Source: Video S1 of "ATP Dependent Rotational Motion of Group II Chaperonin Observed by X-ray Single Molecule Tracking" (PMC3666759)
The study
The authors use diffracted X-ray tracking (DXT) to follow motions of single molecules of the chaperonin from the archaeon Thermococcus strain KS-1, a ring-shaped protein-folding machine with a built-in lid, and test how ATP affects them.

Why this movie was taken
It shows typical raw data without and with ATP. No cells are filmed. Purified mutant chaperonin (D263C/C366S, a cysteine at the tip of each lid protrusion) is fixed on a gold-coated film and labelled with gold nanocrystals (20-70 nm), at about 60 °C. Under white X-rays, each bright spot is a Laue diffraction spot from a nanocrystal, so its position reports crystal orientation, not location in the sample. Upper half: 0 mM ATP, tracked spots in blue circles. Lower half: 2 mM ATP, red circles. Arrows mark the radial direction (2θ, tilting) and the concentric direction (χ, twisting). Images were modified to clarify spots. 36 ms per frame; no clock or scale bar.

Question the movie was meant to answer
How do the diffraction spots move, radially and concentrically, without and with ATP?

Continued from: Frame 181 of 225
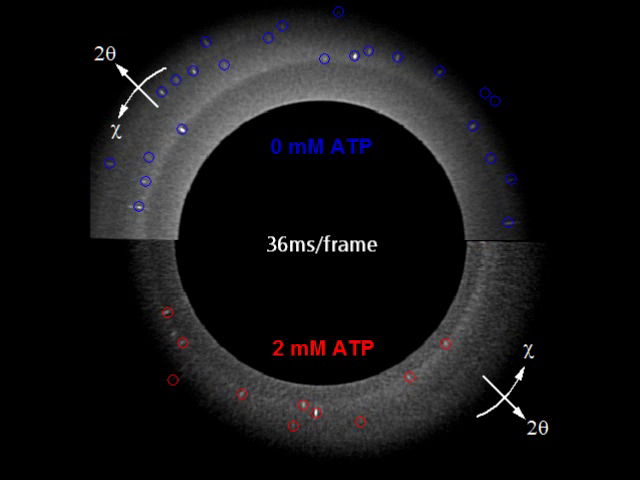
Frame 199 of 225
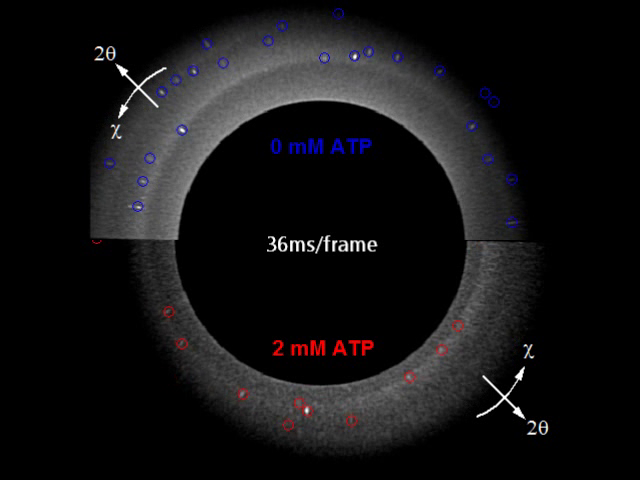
With 2 mM ATP, four chaperonins keep twisting against the χ arrow, most of them at nearly constant 2θ. The strongest reporter turns about 3° in four successive steps, for roughly 10-12° of rotation since frame 136 without a clear reversal. Its neighbour turns only half as far, and two other complexes each rotate about 2.5° stepwise, while one on either side of this group holds still, which again excludes film rotation. The movers tend to advance and pause in the same exposures, so they are not wholly independent. A net turn built from repeated small advances fits ATP-driven rocking of subunits around the ring axis, though biased slackening of a tether, or a pull common to all, could look alike. A further 1.7° turn is less secure, because that track lapsed before being recircled. An outer circle wavers and then loses its track; a new circle beyond the recorded pattern is not credible evidence of a jump.

Without ATP, nearly all complexes hold their orientation with almost no twist. Two move slightly outward and a few inward, which is the little that slow relaxation and thermal flexing of apical domains or linkers leave by now.

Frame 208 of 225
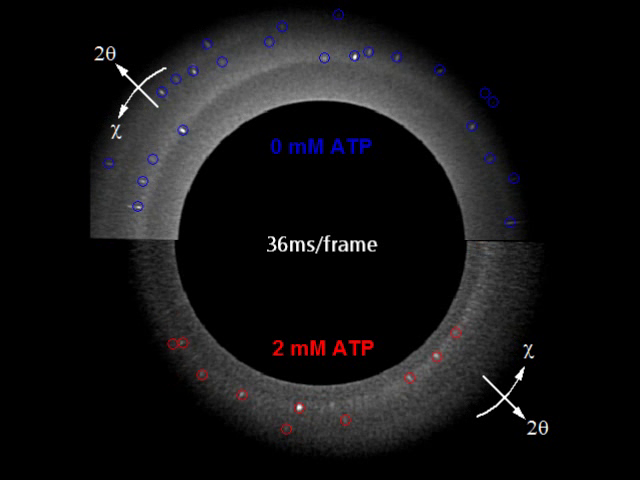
With 2 mM ATP, four chaperonins again twist against the χ arrow at little-changed 2θ, and none clearly turns back. The strongest reporter rotates about 3° in two equal steps, bringing its turn since frame 136 to about 13-15°; its bright intermediate position shows it did not switch to the faint adjacent track, which ends. Two others turn 2.5-3°, one mostly early, and a fourth nearly 2°. Three scarcely move, so film rotation remains excluded. Turning that accumulates fits ATP-driven subunit rocking around the ring axis. The total is within one lid stroke, since the protrusions of this chaperonin turn about 35° when ATP is released (PMC3136518). It took only about 0.6 s, however, quicker than the 2-6 s delay found for the closing twist (PMC5413064), so tether slippage remains a real alternative. One complex mainly tilts outward. The implausible circle beyond the pattern vanishes, supporting a tracking error; another track ends and two begin, with no established link.

Without ATP, the largest tilt is inward, in a faint spot by the gold film's ring. A few others shift slightly with twist below about 0.5°, and the rest are at rest.

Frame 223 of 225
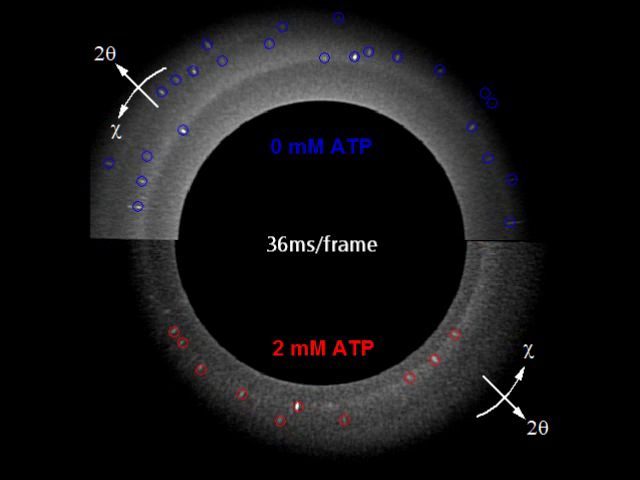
With 2 mM ATP, some chaperonins finish the movie still twisting against the χ arrow. Three crystals turn about 3°, 2.5° and 1.5° and tilt inward as they go. The largest makes most of its turn midway, when its faint spot brightens; another advances gradually. A fourth turns just over 1° at constant 2θ. The strongest reporter nearly stalls, turning 0.5°, as an intermittent ATP-driven stroke, or a tether reaching its limit, would produce. Several neighbours hold still. No track is lost, making these turns more secure.

Without ATP, almost every complex now holds its orientation, with twist below about 0.5°. One faint spot by the gold film's ring shifts outward. The arrangement has also come back towards that of frame 1: about four in five of the spots circled then have one close by again, against fewer than half at frame 6. The ATP-free complexes thus mostly relaxed after an early displacement, or the first image belongs to the settled state.

Over the whole movie, complexes with ATP twist, and those without hardly do. ATP-driven subunit rocking around the ring axis is a possible cause, but the mid-movie reversals, the turns made in step and the few spots leave its net direction and link to lid closure unproven.

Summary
The group II chaperonin of Thermococcus KS-1 is a double-ring folding machine. In related work, ATP makes its subunits rock and swing their helical protrusions into a built-in lid; the lid partly closes within 1 s of ATP binding, the closing twist follows within 2-6 s and then reverts (PMC5413064). Here each gold crystal reports how one tethered complex tilts (2θ) or twists (χ).

Without ATP, complexes tilted inward or outward, usually with under 1° of twist. The clear spots did not jitter about fixed positions. They were displaced between frames 1 and 6 and then slid smoothly, in shrinking steps, to rest. The typical tilt per exposure fell more than tenfold. This looks like relaxation of linkers or lid regions rather than steady thermal flexing.

With 2 mM ATP, complexes tilted too, but many also twisted by several degrees. They turned mainly against the χ arrow at frames 6-33, slowed by 42, reversed at about 96-109, hesitated at 123, and turned mainly against the arrow again from 136 to 223. At least three held still.

The movie contains 50 exposures, each shown for four or five video frames. At 36 ms each they cover about 1.8 s, probably too short to show a full lid cycle.

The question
The movie answers this partly. Without ATP, spots move almost purely radially, in both directions, and rarely change χ (frames 6-60). With ATP, radial motion persists and concentric motion is added, often 1-4° per interval (frames 15-33, 105-109, 136-208). For the clearly visible tracks, the median twist per exposure is about 0.6° in the ATP movers, against about 0.1° or less in the fixed ATP spots and in the ATP-free ones. Fixed neighbours exclude rotation of the whole film.

The direction is less clear. Turning against the χ arrow predominates, but frames 96-109 show sustained reversal. The movie also cannot show lid state, link a turn to hydrolysis, or represent the population. The ATP spots are few, some tracks break or follow barely visible spots, and the examples were chosen as typical.

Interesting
1. *Large net turn.* The strongest ATP reporter moves about 25° against the arrow between frames 1 and 223, if it is one crystal throughout. The protrusions of this chaperonin rotate about 35° on ATP release (PMC3136518), so the angle fits within one lid stroke. The reversal midway does not fit a single smooth stroke, and the late run of 13-15° took only about 0.6 s, near 20° per second. A related chaperonin showed about 40 mrad, or 2°, per second during its closing twist (PMC5413064). Tether slippage is a real alternative. I am confident of the displacement, but not of its cause. Test it with ADP, non-hydrolysable ATP analogues, hydrolysis-dead and lidless mutants, and crystals on linkers alone.

2. *Complexes turning in step.* With ATP, several movers start, stop and reverse in the same exposures, as when four turn along the arrow between frames 105 and 109, although fixed spots beside them do not move and one mover goes the other way. Unsynchronised ATP cycles should not do this. A pull common to loosely held crystals, or several spots from one crystal, could. I am fairly confident of the coordination, but not of its cause. Test it by indexing the crystals, repeating without ATP under the same flow and beam, and using caged ATP. The fixed spots may be inactive or doubly anchored complexes; varying anchor density would tell.

3. *ATP-free relaxation.* Most ATP-free spots change place in one step after frame 1, then drift back, and by 223 about four in five of the frame-1 positions are occupied again. An early disturbance such as beam heating could do this, or the first image may be out of order. I am confident of the drift, and unsure of its cause. It means the two halves differ in more than ATP. Test it by discarding early exposures, varying X-ray dose and including crystals fixed directly to the film.

